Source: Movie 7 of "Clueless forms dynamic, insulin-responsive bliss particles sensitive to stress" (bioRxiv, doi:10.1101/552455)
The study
Clueless (Clu) is a ribonucleoprotein needed for normal mitochondrial function. It was already known to form large particles in the cytoplasm of female germ cells. The authors use live imaging of ovarian follicles, with fixed tissue, to ask how these particles behave and how they relate to nutrition, insulin and metabolic stress.

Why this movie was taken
It is the live test of general oxidative stress. A follicle was dissected from a well-fed clueless CA06604 female, whose Clu is tagged with GFP, and cultured in insulin-containing medium. Hydrogen peroxide (1 µM) was added and treatment lasted 15 min while filming; the exact moment of addition relative to the first frame is not stated. Single greyscale panel: white is Clu::GFP. Spinning disk microscope, 60x, one frame every 15 s for 15 min (61 frames); the printed clock runs from 00:00 to 15:00 (min:s). Scale bar 40 µm.

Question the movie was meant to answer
Does the distribution of Clu-GFP in the follicle change during hydrogen peroxide treatment, and if so how, when and where?

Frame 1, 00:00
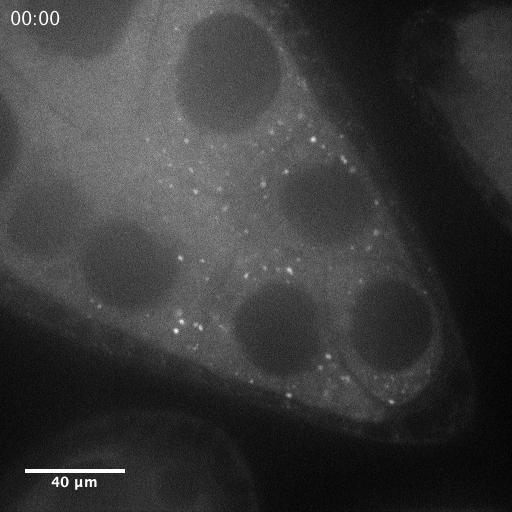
The follicle is a germline cyst: nurse cells, joined by ring canals and wrapped in a thin somatic epithelium, make RNA, protein and organelles for the oocyte, which is not recognisable in this field. The large round areas lacking Clu::GFP are polyploid nurse cell nuclei, roughly 30 to 40 µm across. The tapered end is probably anterior, since the oocyte lies posterior. The enveloping follicle cells give only faint signal.

Other work shows that Clu binds mRNAs and ribosomal proteins and associates with the mitochondrial outer membrane, supporting nuclear-encoded mitochondrial proteins. Here Clu::GFP sits in two cytoplasmic pools: a diffuse haze filling the nurse cells, and scattered particles, from barely resolved dots to bodies about 2 µm wide. Many particles lie between nuclei, near nuclear edges or along the cell cortex, and the close-up shows several beside the nuclei. Their density is uneven between cells, though one optical plane undersamples them.

Such particles fit a well-fed female and insulin-containing medium. Peroxide may already be present, so this is not a certain untreated baseline. The experiment asks whether oxidative stress makes Clu leave the particles for the diffuse pool, condense further or relocate; loss by dispersal should leave the haze intact, whereas degradation should dim it.

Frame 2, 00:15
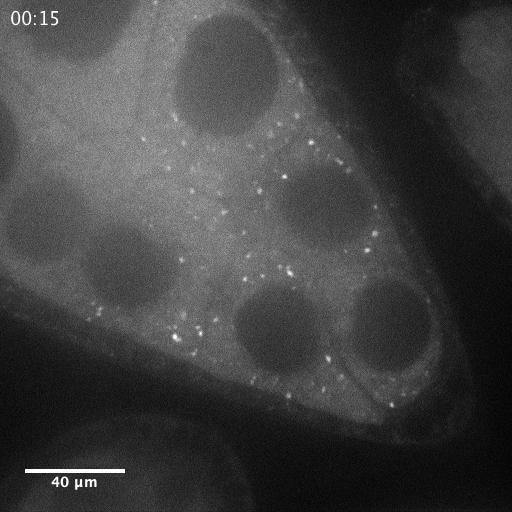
The nurse cells keep Clu in both pools, with no sign yet of release from the particles or of loss of the protein. Most of the brighter particles can be matched across these 15 s, including those beside nuclei and along the cortex, and the diffuse Clu::GFP haze is about as strong as before. Some faint dots disappear and others appear, which small bodies crossing a thin optical plane would explain as well as assembly or disassembly.

The particles are mobile: many sit roughly 1 to 3 µm from their earlier positions. Part of this is a slight shift of the whole follicle, but neighbours move by different amounts, so some motion is probably their own, by cytoplasmic flow or microtubule transport. Near the cortex, two bright bodies now lie almost touching; whether they are the earlier separated pair, or will fuse, is unclear. If peroxide is already present, it has not visibly redistributed Clu.

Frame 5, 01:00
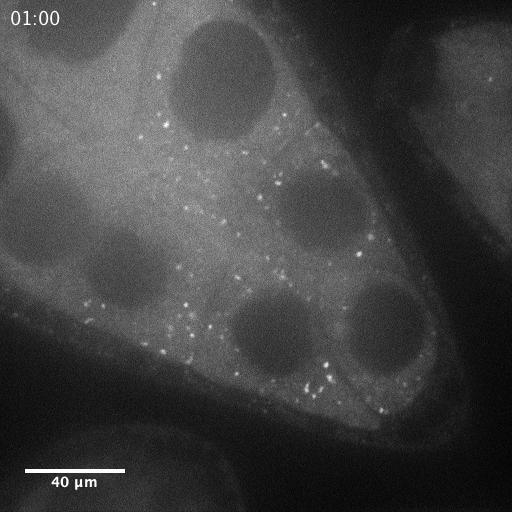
The nurse cells still hold Clu in particles as well as in the diffuse pool, so one minute into the recording there is no sign that peroxide has dissolved the particles or depleted the protein. The particles differ in mobility. Two bright bodies beside one nucleus keep almost the same place relative to it for 45 s, as if trapped or tethered, possibly to crowded perinuclear organelles. Others rearrange over several micrometres: near the boundary between the two most anterior nurse cells, a few scattered bodies give way to a tight group of about five. Cytoplasmic flow or microtubule transport could gather them; local assembly is less likely but not excluded.

A different Clu::GFP structure also shows: a faint, soft-edged patch several micrometres wide beside the most anterior nucleus, on the side facing its neighbour. It is far less bright than the particles and stays put, so it may be Clu on a cluster of organelles such as mitochondria.

The closely paired cortical bodies cannot be followed to a fusion. A bright body above one nucleus fades, but the follicle also shifts late in this interval and some nuclear profiles shrink, so a changed optical plane explains such losses, and some gains, better than Clu release does.

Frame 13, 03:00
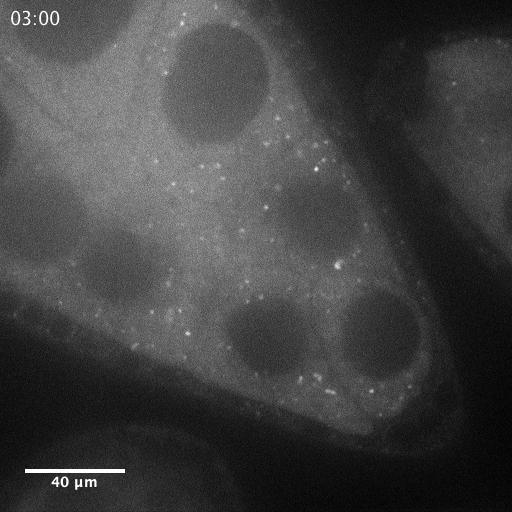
The nurse cells still hold Clu in particles and in the diffuse pool at three minutes, but the brightest bodies have become fewer, from about 34 in the plane at 01:30 to about 19 now. This is not yet convincing dispersal: the fall is gradual, the wider set of clearly visible particles is little changed at about 55 to 65, and the edge of the nucleus nearest the upper flank has blurred, so a focal shift may contribute. The haze is as strong, which argues against large-scale degradation of Clu.

The particles keep regrouping. Beside that same nucleus, two similar bodies sit roughly 10 µm apart until 01:30. By 01:45 the upper one is gone and a faint companion touches the lower; an irregular, elongated body follows, then by 02:30 a compact one roughly 3 µm across, with about the summed signal of the two. Clustering or fusion fits well, though the meeting itself is not resolved and the product looks two-lobed at 02:45. Near the lower cortex, scattered dots briefly form a short chain, then separate; the tight anterior group also lines up before thinning. Contact therefore need not mean lasting fusion. Transport along microtubules or cytoplasmic flow could produce this, and none of it is clearly a peroxide response.

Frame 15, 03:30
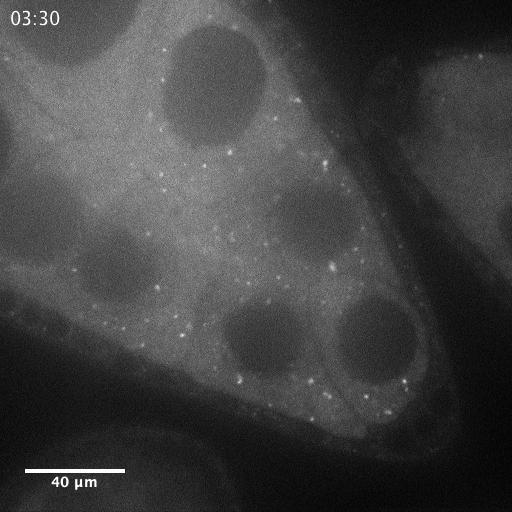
The nurse cells still keep Clu in many particles against an undiminished haze, but the loss of the brightest bodies noted at 03:00 has not been made good: they number about 20, and the wider set of clearly visible particles has slipped to about 50, the lowest so far. Thirty seconds is too short to separate the start of dispersal from particles leaving a thin plane.

Individual bodies still move within that population. Beneath the largest nucleus in view, a pair seen at 03:00 gives way by 03:30 to one bright body nearer the nuclear edge, and bright bodies also stand out below one anterior nucleus. The compact body beside the upper-flank nucleus persists but looks slightly longer and dimmer, so if it formed by clustering, the product has lasted about a minute. Above that nucleus, a loose group loses its brightest member by 03:15, and by 03:30 one bright body with a small companion lies nearer the cortex. Coalescence is possible, but no merging is resolved. Several anterior particles merely follow the follicle's shift of about 2 µm, suggesting they are held in place while others travel, probably on microtubules or in cytoplasmic flow.

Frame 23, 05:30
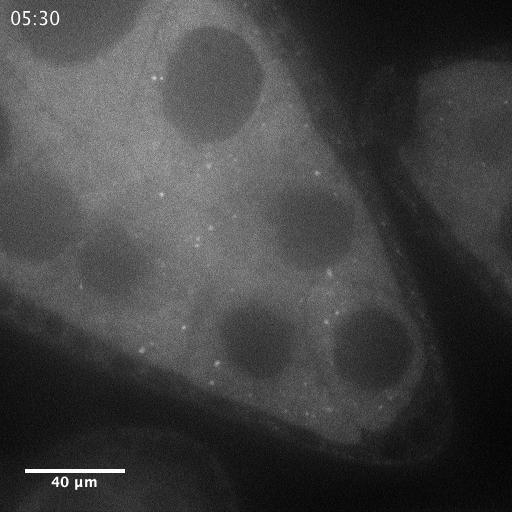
The nurse cells are now losing Clu particles, and the loss is sustained rather than a flicker. Clearly visible particles in the plane fall from about 50 at 03:30 to about 36 at 04:00 and about 20 by 04:45, then hold near 20 to 25 until 05:30. The fall follows on from the earlier thinning of the brightest bodies, which in hindsight was probably its beginning. The fine dots around the nuclei and along the cortex thin out in several nurse cells at nearly the same time, as expected if a signal or chemical reaches the whole cyst. The haze stays as strong, which argues against Clu degradation or bleaching and fits dispersal, probably triggered by peroxide. Released Clu might brighten so large a diffuse pool too little to see.

The loss is uneven. The compact body beside the upper-flank nucleus persists, flickering, and is dimmer at the end, so larger assemblies may dissolve more slowly. Small pairs still come into view, including one between the two most anterior nuclei, so traffic or local assembly continues. Some nuclear profiles shrink slightly, so the plane is drifting, but that alone does not explain so broad a decline; later frames must show whether it lasts.

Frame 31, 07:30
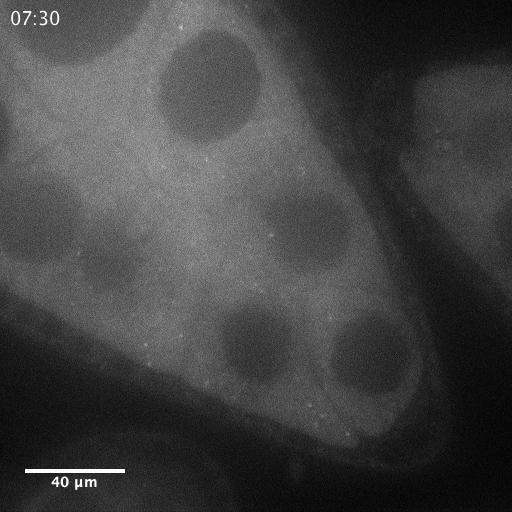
The nurse cells keep losing Clu particles, and the loss begun before 05:30 has not reversed, so dispersal is now the best reading. By 07:30 only sparse, mostly dim dots remain in several nurse cells, while the diffuse Clu::GFP stays about as strong, again arguing against wholesale degradation. One small nuclear profile blurs and shrinks, showing some drift in plane, but the largest and most anterior nuclei stay well outlined while particles around them disappear.

Individual bodies fade at different times. The pair beside the most anterior nucleus dims by 05:45 and is gone by 06:15; the larger body beside the upper-flank nucleus becomes a dim, broader patch, then is lost by 07:15, as gradual dissolution would predict. Two bright anterior bodies appear at 06:15, draw together, then dim without lasting fusion, so movement continues.

Peroxide probably weakens the interactions holding Clu in particles, directly or through signalling. Classical stress granules, in contrast, typically assemble under oxidative stress.

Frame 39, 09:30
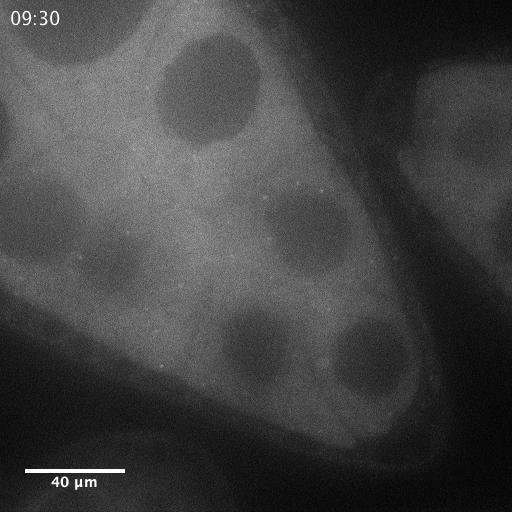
The nurse cells have now lost nearly all their visible Clu particles: about 4 clearly visible ones remain in the plane at 09:30, against about 60 at the start. Most of the loss was over by about 07:00, and since then the cells have held a small residue of 5 to 10 that only now thins further, so dispersal is slowing mainly because few are left. Scattered small dots remain, including three along the edge of the upper-flank nucleus and one at the lower cortex. The diffuse Clu::GFP stays as strong and the upper-flank nucleus is outlined slightly better than before, so neither Clu degradation nor defocus readily explains the depletion.

The remaining bodies disappear at different times. Near the anterior cortex, one bright body with a small companion stands out from 07:45, loses brightness as a single dot through 09:15 and is gone by 09:30. A lower-cortical dot vanishes at 09:15, yet one is visible nearby at 09:30, so some movement or local assembly probably persists.

Beside the most anterior nucleus, a faint patch several micrometres wide shows clearly again from 09:00. A similar one lay on that side of the nucleus in the first two minutes, while particles were plentiful, so it is probably one stable structure re-entering the plane rather than a particle coming apart.

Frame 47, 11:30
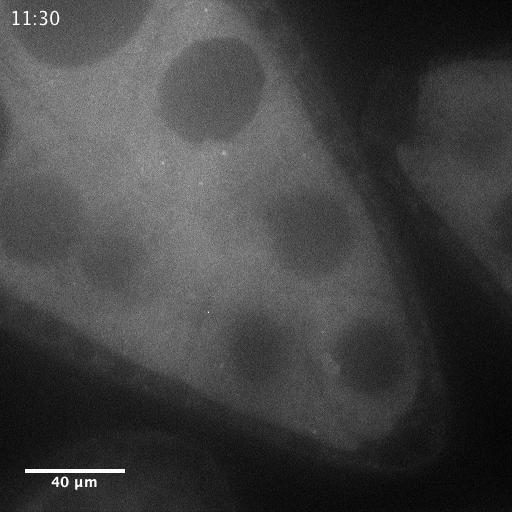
The nurse cells have settled into a largely dispersed state: Clu stays mostly diffuse, with only a sparse, changing set of small particles and no recovery of the earlier population. The diffuse Clu::GFP remains about as strong, and the largest nucleus stays sharply outlined, so neither degradation nor general defocus explains the scarcity.

The residual particles still move or turn over. The three along the upper-flank nucleus go one by one, with a single dot left by 10:15. Another dot at that nucleus's edge holds its place from 10:30 to 11:15, perhaps tethered, then is gone by 11:30. A few small bodies appear in the cytoplasm beneath the largest nucleus from 10:15, probably carried through the plane, though limited reassembly is possible.

Beside the most anterior nucleus, the faint patch persists for these two minutes and becomes more irregular, with no lasting loss of contrast. Structures that hold Clu this way seem to resist whatever disperses the particles; Clu on clustered organelles would fit.

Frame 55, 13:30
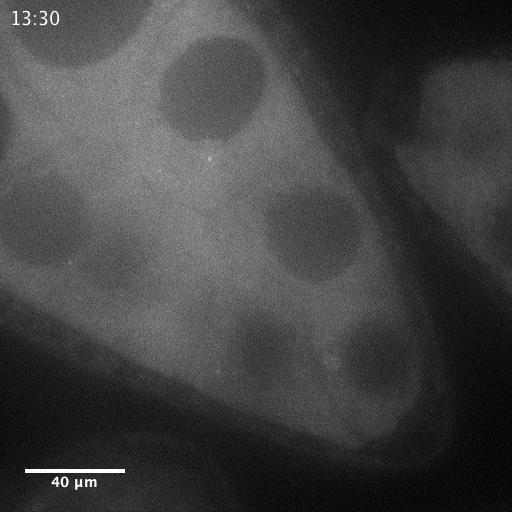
The nurse cells remain in the dispersed state, with Clu mostly diffuse and no recovery of the particle population. The upper-flank nucleus becomes larger and sharper in profile while the most anterior one shrinks, so the plane is sampling somewhat different cytoplasm. That cytoplasm is equally poor in particles, which strengthens dispersal over bodies merely leaving focus. The diffuse Clu::GFP shows no marked dimming, again arguing against wholesale degradation.

The few remaining particles still come and go. Several small dots cross the cytoplasm between the largest and upper-flank nuclei around 11:45 to 12:15 and are mostly gone by 12:45. One dot at the cortical side of the upper-flank nucleus holds its place until about 12:30, then fades. A single brighter body lies beneath the largest nucleus from about 13:00 to 13:30; transport into view or limited reassembly could explain it.

The faint patch beside the most anterior nucleus persists without measurable fading while the last particles go. That favours Clu on a stable structure, perhaps clustered mitochondria.

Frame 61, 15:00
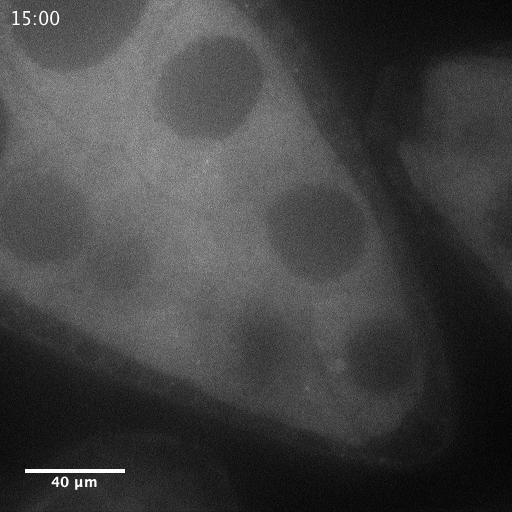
The nurse cells end the recording with Clu still dispersed: the diffuse pool is about as strong as before, a few dim particles remain, and the earlier population has not recovered. The body beneath the largest nucleus survives all 90 s, wandering within a few micrometres without net travel and looking fainter at 15:00. It flickers on the way, so movement through the plane explains this as well as dissolution. Its confinement suggests crowding or loose tethering rather than directed transport. A dot near the lower cortex is lost by 14:00, while one shows between the two most anterior nuclei by 14:45. The patch beside the most anterior nucleus persists, again favouring a stable structure.

Overall, Clu particles were lost across several nurse cells, mainly between about 03:30 and 07:00, with half gone by about 04:00, without marked loss of diffuse Clu. Insulin in the medium did not prevent this. Peroxide is the likely trigger, and in later work peroxide likewise disassembles Clu particles quickly in cultured follicles (PMC11370489); proving it here needs an untreated follicle filmed alongside for the same time. Reversibility is untested here.

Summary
Nurse cells supply the oocyte with RNA, protein and organelles. Clu, an RNA-binding protein that in other work binds ribosomes at the mitochondrial outer membrane (PMC4823986), sits in their cytoplasm in a diffuse pool and in particles up to about 3 µm wide. For the first three minutes the nurse cells keep some 55 to 75 clearly visible particles in the plane, some held beside nuclei and others travelling or grouping. The movement is probably microtubule transport, since in other work it needs intact microtubules (PMC11370489). The brightest bodies begin to thin out between about 01:30 and 03:00, with no recovery.

From about 03:30 particles are lost in several nurse cells at nearly the same time: about 50 remain at 03:30, 36 at 04:00, 20 at 05:30, 6 at 07:00 and 4 at 09:30. Within this shared decline bodies disappear one by one. From 11:30 to 15:00 the cells stay dispersed, with a few small, changing dots and no recovery. The diffuse Clu::GFP changes by only a few per cent, so Clu is probably released rather than degraded. Peroxide may loosen the interactions that hold particles together, but this movie does not test the mechanism. In later work a translation inhibitor that stalls ribosomes on mRNA, cycloheximide, protects the particles from peroxide (PMC11370489), so a stress-induced loss of polysomes is one candidate.

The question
Yes: Clu shifts from particles plus haze to almost entirely haze. Compare 01:00 and 03:00 (many particles) with 05:30 (few), 11:30 and 15:00 (almost none). The loss runs mainly from about 03:30 to 07:00 on the movie clock, half being gone by about 04:00, across the nurse cells that had particles, in perinuclear, central and cortical cytoplasm alike. Focal drift occurs, but well-outlined nuclei at 11:30 and 15:00 have few particles around them.

The movie answers how and where clearly, and when only partly, because the moment of addition is unknown. It does not prove cause. Two companion movies help: an untreated follicle keeps most of its particles through 201 exposures over about 3.5 min, and a follicle given insulin forms particles and still has many at 34 min. Neither follows an untreated, well-fed follicle for 15 min under identical illumination, which is the control needed.

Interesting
1. A faint patch several micrometres wide beside the most anterior nucleus is present from 00:15 to 02:00, before the loss, comes and goes as the plane shifts, and stays in view from 09:00 to 15:00 when nearly all particles have gone. It may be Clu on clustered mitochondria or another stable structure that resists dispersal. Confidence: moderate that it is one lasting structure, low on identity. Test: co-image a mitochondrial dye and a free GFP control.

2. Two similar bodies beside the upper-flank nucleus give way between 01:45 and 02:30 to one roughly 3 µm body with about their summed signal, which then outlasts many small dots, fading between 05:30 and 07:15. Particles may merge, and larger assemblies may dissolve more slowly or differ in composition. Confidence: moderate for the merger, low for slower dissolution, from one body in one plane. Test: track particle volumes in fast z-stacks.

3. The neighbouring follicle shows a few dots from about 01:00 to 06:00 and none obvious at 11:30 or 15:00. Dispersal may follow exposure in the dish rather than one follicle's condition. Confidence: low, since at most about six dots are visible and this follicle slides further into view during the first minutes. Test: film many follicles with and without peroxide, then wash it out.

